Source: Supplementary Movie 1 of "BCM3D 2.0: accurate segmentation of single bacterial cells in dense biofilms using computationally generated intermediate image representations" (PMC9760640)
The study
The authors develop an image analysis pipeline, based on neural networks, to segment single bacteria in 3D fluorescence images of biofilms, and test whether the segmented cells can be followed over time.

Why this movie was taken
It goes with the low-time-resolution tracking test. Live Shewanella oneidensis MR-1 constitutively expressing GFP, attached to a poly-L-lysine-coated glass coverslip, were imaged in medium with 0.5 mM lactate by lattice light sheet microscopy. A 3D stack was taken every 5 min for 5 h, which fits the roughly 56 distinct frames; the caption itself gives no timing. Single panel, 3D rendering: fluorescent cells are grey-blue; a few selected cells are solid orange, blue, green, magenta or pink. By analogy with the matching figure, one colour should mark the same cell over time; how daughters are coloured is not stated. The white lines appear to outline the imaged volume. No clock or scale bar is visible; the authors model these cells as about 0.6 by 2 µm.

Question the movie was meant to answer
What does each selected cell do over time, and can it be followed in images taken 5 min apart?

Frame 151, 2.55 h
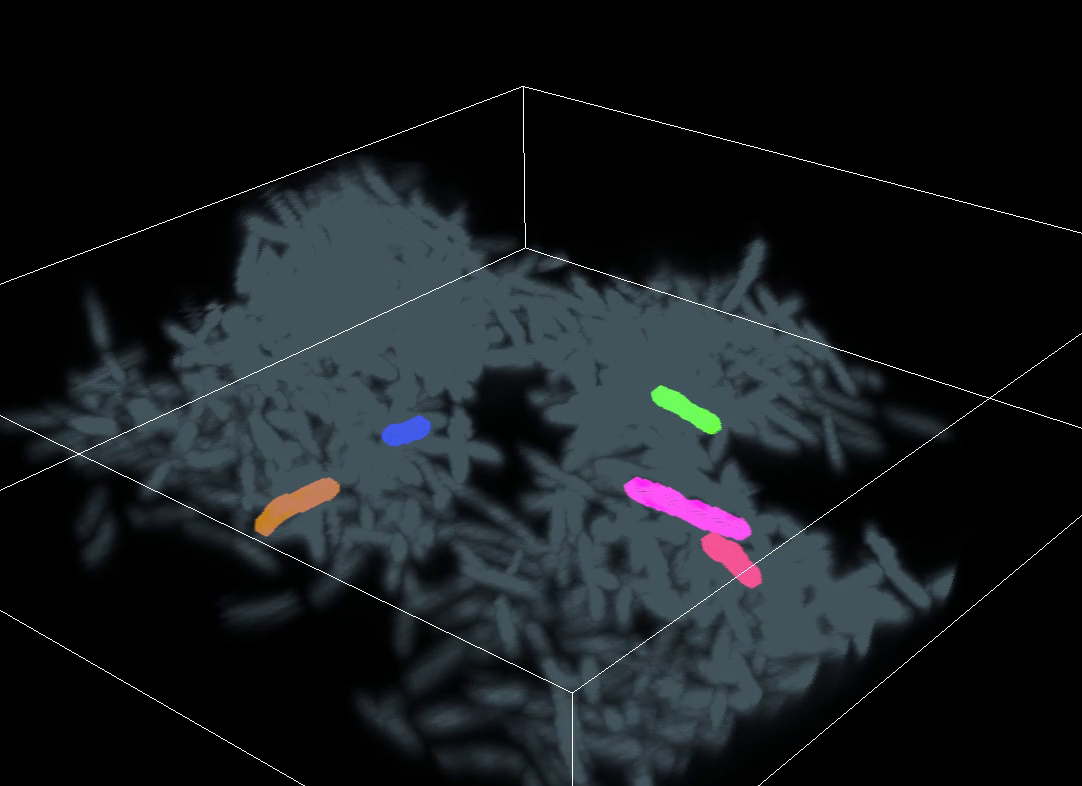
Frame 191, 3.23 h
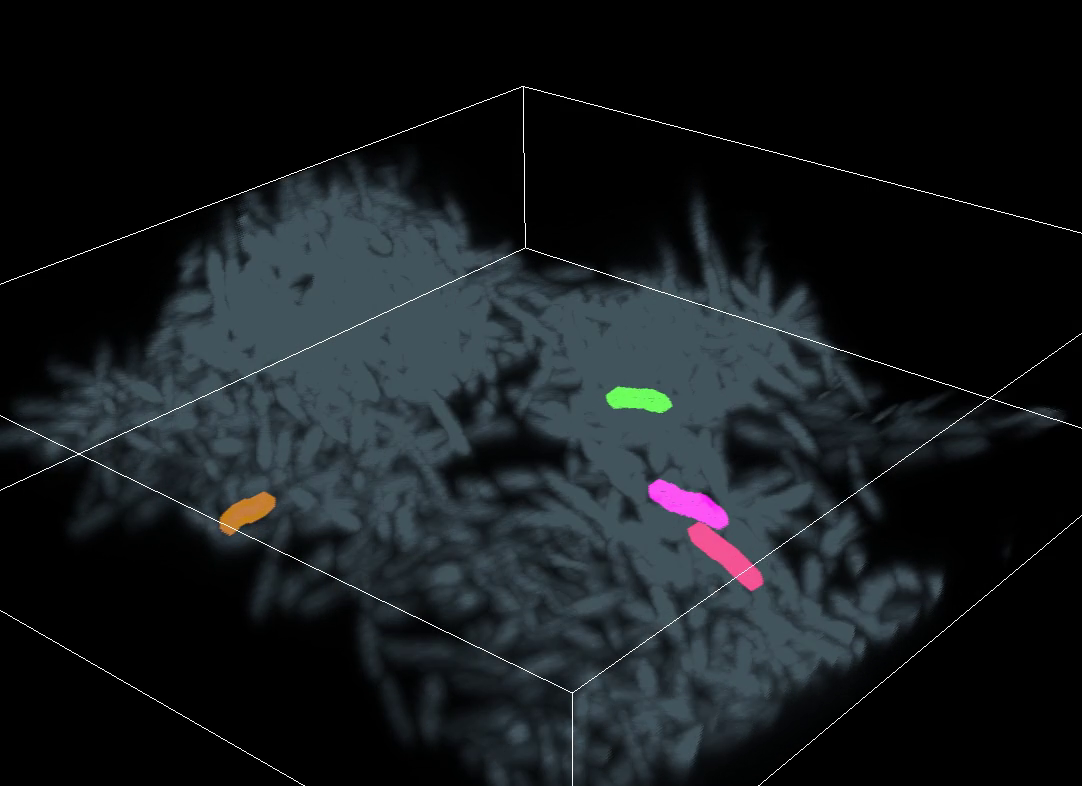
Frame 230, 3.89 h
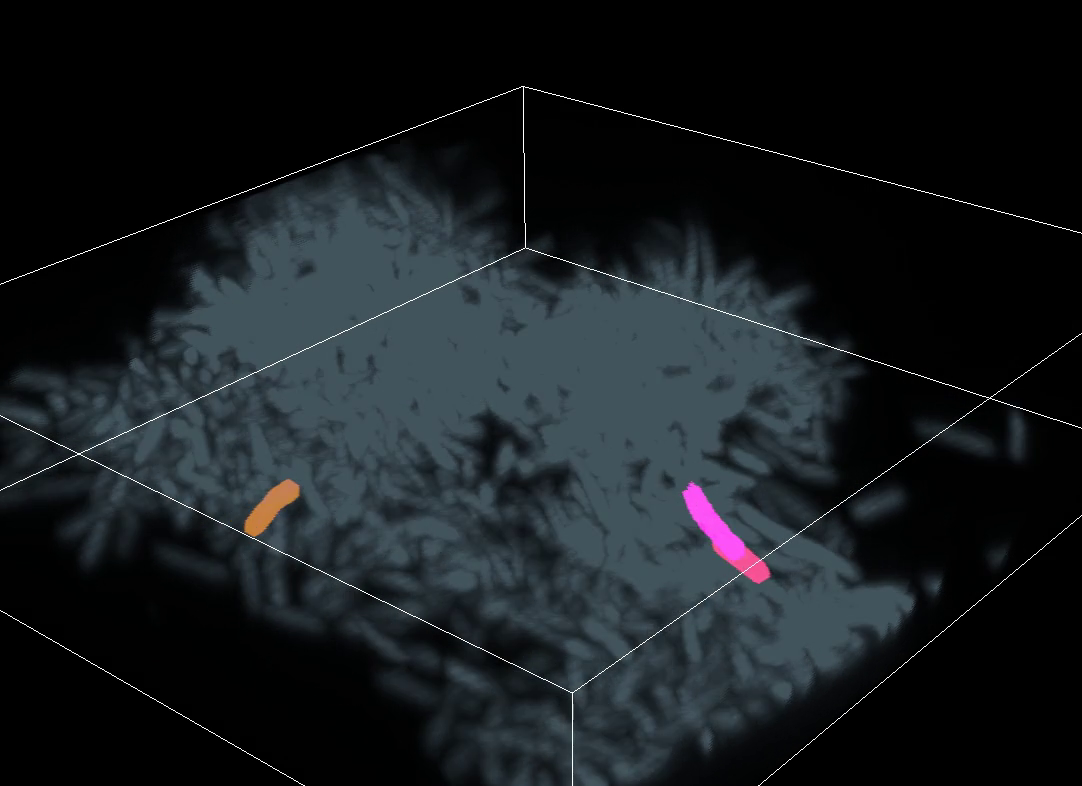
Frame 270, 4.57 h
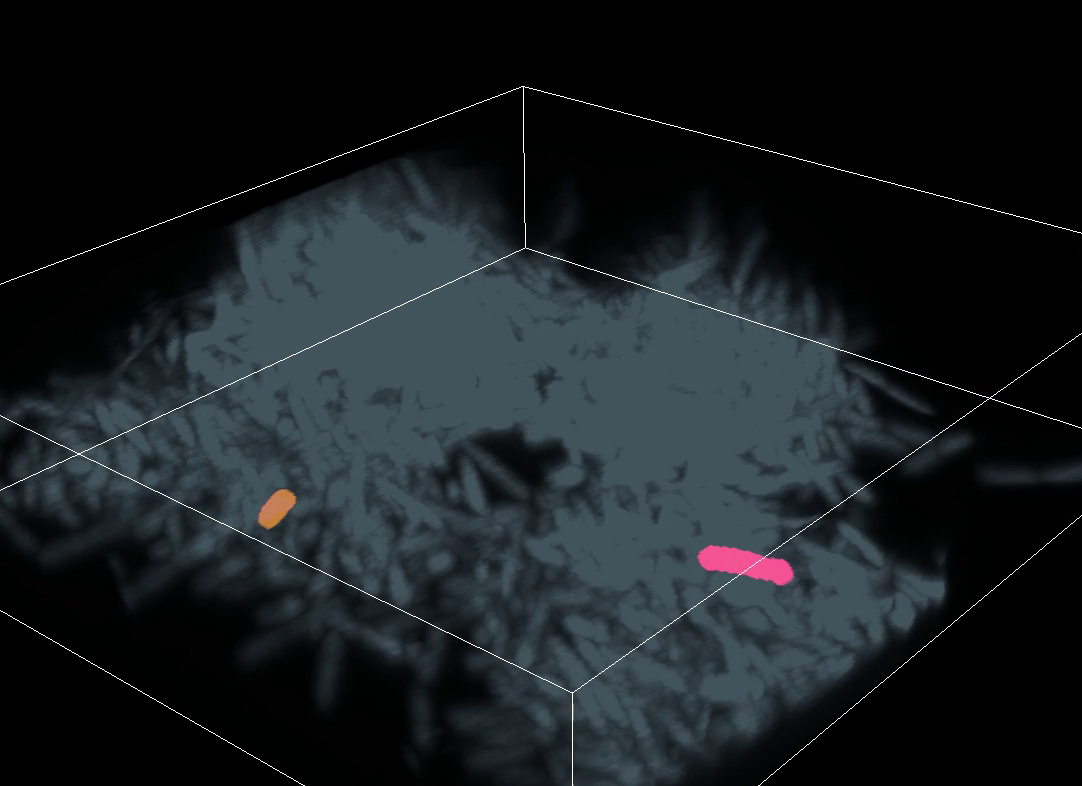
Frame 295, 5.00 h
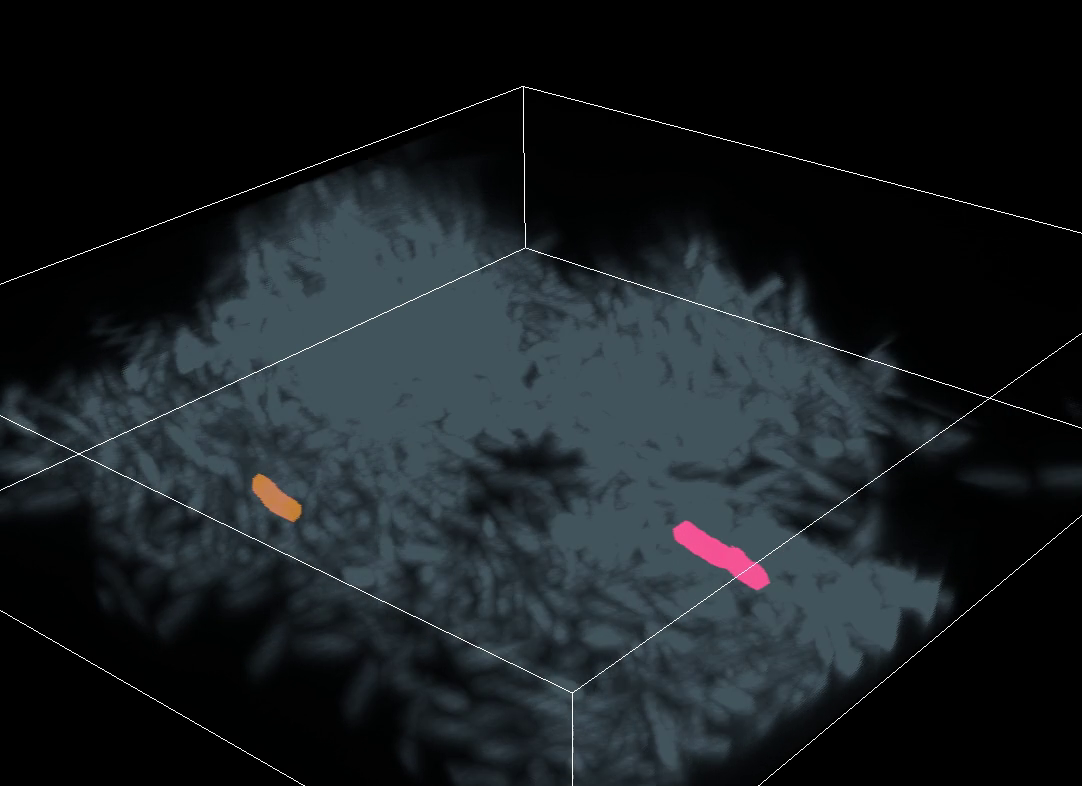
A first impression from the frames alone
An enclosed pocket nearly closes, reopens and stays open while fast-moving cells appear in it. Seen: the gap shrinks to a small pocket by about 3.9 h, is clearly wider again at 4.42-4.85 h, and is partly refilled at 5.00 h. Sets of thin parallel streaks lie in it at 2.70 h, fainter ones at 3.71 h and one long thin streak at 4.71 h. Loose rods lie inside and change between time points. Known: in other species, motile cells occur inside hollow biofilm interiors before dispersal. Inference: weakly attached or swimming cells may use or maintain an unfilled cavity, so growing neighbours do not simply seal it. Passive shifting of the surrounding mat, or the oblique view over an uneven rim, could also change its apparent size.

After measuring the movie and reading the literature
Biofilm gap shrinks in fits and starts
In one Shewanella biofilm, dark space in a gap between growing clusters fell about threefold in the second half of a five-hour movie, with the largest opening narrowing and widening repeatedly, and blurred, probably moving, cells showed up both in the gap and outside the biofilm.

What could not be tested comes first: there are no raw 3D stacks, no fast imaging and no non-motile control, so neither the gap's volume nor any role of swimming can be shown. Everything below is one gap in one movie.

The space is not hollowed out of a finished biofilm. It is open ground between separate patches from the first stack, narrowing as they grow together; its largest opening falls from about 30,000 to 9,179 px by 2.55 h.

After that, closure is irregular. The reported minimum is real: 1,409 and 1,446 px at frames 230 and 235, then 4,916 px at 241. But it is one of six local minima in 25 stacks; the opening was 5,221 px two stacks earlier and is 1,631 px in the last. A post hoc test of dip and recovery gives p=0.014, and the exact minimum changes with threshold. Total dark area meanwhile falls from 9,690 to 3,474 px (rho=-0.68). So the gap is shrinking, while its largest visible piece flickers. Its outline is mostly redrawn every 5 min (median overlap 0.32) and different rods lie in it.

Streaks are clear in 3 of 25 stacks and doubtful in 3 more. They are probably cells moving while the sample was stepped through the light sheet one plane per 5 or 10 ms. Similar broken objects lie at or beyond the right rim in roughly 12 of the same 25 stacks, by eye, so they are not special to the gap. I had thought their direction followed the box axis; that test failed (about -29 deg predicted, -20 and -15 observed), so their geometry is unexplained.

Does traffic keep the gap open? The opening grew after 2 of 3 clear streak stacks, against 8 of 21 others, too few to decide, and a streak itself splits the dark area. One nearby notch filled while the gap did not; that mildly favours something more than simple filling, but it is one comparison with different geometry.

The paper states motility, association and dissociation and shows the changing gap in Fig. 4d without measuring it; Supplementary Fig. 10 tracks single cells only. Swimmers in cavities are known in P. aeruginosa. I judge this a modest case of a known kind: growth narrowing plus exchange of loose cells, seen through an oblique, clipped rendering.

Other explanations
(1) Swimmers or loose cells keep the gap open: about 8%. For: streaks and changing rods lie in it; the notch fills; the opening grew after 2 of 3 clear streak stacks (log2 steps -0.84, +1.17, +1.21) versus 8 of 21 other steps. Against: 3 events cannot separate these; counting the three fainter ones it is 3 of 6 versus 7 of 18 (from a check areas); a streak itself splits the dark area, so a later rise is partly built in; total dark area declines; no non-motile control.
(2) Mainly viewing angle, display clipping or registration: about 15%; it surely contributes. For: cells clip at green=84; largest opening swings more than the total; the minimum depends on threshold. Against: no correlation with saturated fraction (rho=-0.20, p=0.35). Shifts <=0.2 px do not exclude drift, since static box lines may dominate them. The authors drift-corrected.
(3) Pseudomonas-like hollowing before dispersal: about 2%; the gap exists from the start and shrinks.
(4) Streaks are stage jerk or camera noise: about 15%. Neighbouring rods in the same stacks look unbroken, but the similar angle at 158 and 214, 50 min apart, is what an acquisition artefact of any moving or static object could also give.

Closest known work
Nearest: PMC2654510 (P. aeruginosa Psl matrix; opened at passages). Same: motile cells in an internal space. Different: that cavity forms inside a mature microcolony with matrix loss and cell death; this is leftover ground between patches. Left as new: only that one such gap in S. oneidensis fluctuates while shrinking. PMC9760640 (source, opened): same dataset, gap visible in Fig. 4d, motility stated, gap not measured. PMC9273218 (opened at passages): swimmers dig transient pores in a host biofilm; exogenous swimmers, fast 2D imaging. PMC7666153 (opened at passages): states that swimming motility contributes to 3D structure of S. oneidensis biofilm; no gap dynamics. PMC10746223 (central voids after dispersion; search abstract only, a check, not opened).

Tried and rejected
Single close-then-reopen event: rejected, 6 minima. Streaks aligned with the box axis: tested and failed by 9-15 deg in the pocket, claim withdrawn. Streaks followed by widening: 2 of 3 versus 8 of 21, undecidable. Brightness driving the largest area: not supported; total dark area does fall as overall foreground rises (rho=-0.66), as growth would give. Whole-frame drift: weak test because of static lines. Automatic streak detection: failed, 2,312 detections mostly box lines and ordinary rods; replaced by an unblinded count by eye. Unused: frame-34 comb angle (contaminated by box line), its rib spacing (wrong place), frame-8 zigzag angle (coherence 0.47). A check ended in an error; its 276 angle used too wide a box.

